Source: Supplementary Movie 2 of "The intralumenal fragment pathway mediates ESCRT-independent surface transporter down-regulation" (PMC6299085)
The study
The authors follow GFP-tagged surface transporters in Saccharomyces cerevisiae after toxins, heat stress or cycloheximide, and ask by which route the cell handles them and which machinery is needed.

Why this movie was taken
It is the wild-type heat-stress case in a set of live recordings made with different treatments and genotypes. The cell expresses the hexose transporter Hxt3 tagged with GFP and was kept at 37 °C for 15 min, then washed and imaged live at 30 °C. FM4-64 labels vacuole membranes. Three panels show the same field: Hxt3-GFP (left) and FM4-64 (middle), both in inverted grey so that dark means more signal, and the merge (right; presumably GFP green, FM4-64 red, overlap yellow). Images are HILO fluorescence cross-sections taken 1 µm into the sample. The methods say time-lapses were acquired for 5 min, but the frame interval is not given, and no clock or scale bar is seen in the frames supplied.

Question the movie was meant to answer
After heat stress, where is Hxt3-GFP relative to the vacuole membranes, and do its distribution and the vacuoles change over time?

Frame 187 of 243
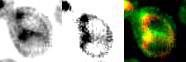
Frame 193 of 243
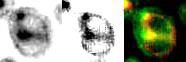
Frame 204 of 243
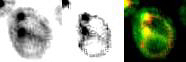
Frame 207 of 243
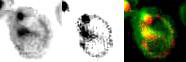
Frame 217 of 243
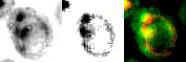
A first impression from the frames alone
The partition is lost from one end, and its Hxt3-rich remainder stays at the opposite vertex. Frames: at 204 a thin oblique Hxt3-GFP line still crosses the contact. At 207 the far half is unresolved in both markers while a wedge remains at the deposit-side vertex. At 213 FM4-64 bridges almost nothing, and by 217 there is one outline with a dense Hxt3/FM4-64 mass beside that vertex. Established: rim fusion of docked yeast vacuoles can cut out the boundary as an intralumenal fragment. Inference: fusion may start at one site away from the cargo-rich vertex, so the boundary swings as a hinged flap before any release. The heavy vertex mass may be the last attachment, or may delay completion. A progressive tilt could give the same order, but no partition returns in the later frames shown.

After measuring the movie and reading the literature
Wall between yeast vacuoles fades from one end
In one heat-stressed yeast cell the wall between two touching vacuoles fades first at one end while a transporter-rich remnant stays at the other, which looks like a one-sided fusion flap already described in print, although tilting of an intact wall cannot be excluded.

The test that would decide this finding, whether the two vacuole lumens join, cannot be run properly: the movie has no lumenal dye and one focal plane. A substitute came out mixed. The upper lumen carries more GFP haze than the lower. That difference shrinks at 204-214, as joining would predict, but from 217 it grows larger than at any earlier stage. Either out-of-focus membrane covers the upper part, or the lumens are still separate.

What is seen, in one cell, is the following. Two docked vacuoles share a wall rich in Hxt3-GFP, densest at the left vertex. The 243 frames are 71 different images, and the event spans five of them, about 2.8 s apart (inference from Fig. 3e). FM4-64 falls below its earlier range in the far third at 207 and in the middle third at 211, but never in the near third; the far third stays at background afterwards. Hxt3-GFP is less tidy: its far line dips at 207, returns thin and bent at 211, and is gone at 214. The line also turns upward on the left vertex. The order is thus supported in FM4-64 and rough in GFP.

I still favour one-sided rim fusion leaving a flap, at about even odds. Movie 3, with cycloheximide, shows a similar order more plainly: the left end goes while the Hxt3-rich right end holds, then that end also detaches. So 2 of 5 movies fit. Movie 1 leaves remnants on both sides, movie 5 cannot be read, and in movie 4 an intact wall turns, blurs and returns. That last case, with the lumen result, makes tilt a serious rival here, at about one in three.

The source paper displays this event in Fig. 3e without describing one-ended loss in the passages read. The review file shows the authors first marked a potential fusion start site there. A later paper, PMC9584418, states the structure: a flap joined at one end and severed at the other, just before the fragment forms. The flap is therefore known.

What is left is whether the cut tends to fall away from the cargo-dense vertex. Two selected cells are no test of that, and whether cargo anchors the flap is untested. Volumes with a lumenal marker over many fusions would settle it. Interest is low.

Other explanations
1. Tilt or rotation of an intact docked pair out of the 1 µm plane (about 35%). For: the line turns before it fades; the lower lumen after 217 is as dark as at the start (25 against 26) while the upper is bright, as two separate lumens would be; a vertical FM4-64 column at the left in 221-235 could be a swung wall; movie 4 shows a wall that turns, blurs and returns. Against: the outline rounds up, no partition returns through 241, the authors mark a new fragment at 3.17, and the lumen difference shrinks at 204-214.
2. Cutting around the whole rim at nearly the same time, the far end being dimmer and so lost in noise first (about 10%). For: far is weakest beforehand, and the lead is one image of 2.8 s. Against: each third is judged against its own earlier range.
3. Bleaching, focus or contrast rescaling (about 5%). Against: near mass and outline persist in the same images.

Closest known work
PMC9584418 (opened) is nearest: in live fusion videos it describes 'a lumenally protruding tube or flap connected to the outside membrane on one end and severed on the other side', formed after partial fusion immediately before fragment formation, and cites earlier papers. Same: one end cut, one attached, cargo-bearing boundary, similar stresses. Differs: Mup1 and Ste3 in ESCRT mutants; the passages read do not relate the hinge to the densest cargo. Left as new: only that possible relation.
PMC6299085 (source, opened): same event in Fig. 3e, vertex-ring model.
PMC11498936 (opened): restates Wang et al. 2002 (not opened), that yeast vacuoles fuse at vertices and release the boundary.

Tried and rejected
Frames 204-217 are not fourteen samples but five. The radial scan picks up other structures after 214 and was not used to time the loss. FM4-64 read along the GFP path was too noisy before the event (down to -34) to use. Fixed lumen discs gave a noisier version of the lumen test, because the partition crossed them in images 40-55 (mean difference -2.7), but the same rise after 217 (51). Automatic end tracking in movie 3 jumps to another spot in frames 23-24 and was replaced by thirds. Searches found no paper relating opening site to cargo density; the cited earlier papers were not found openly, so this is a weak negative.

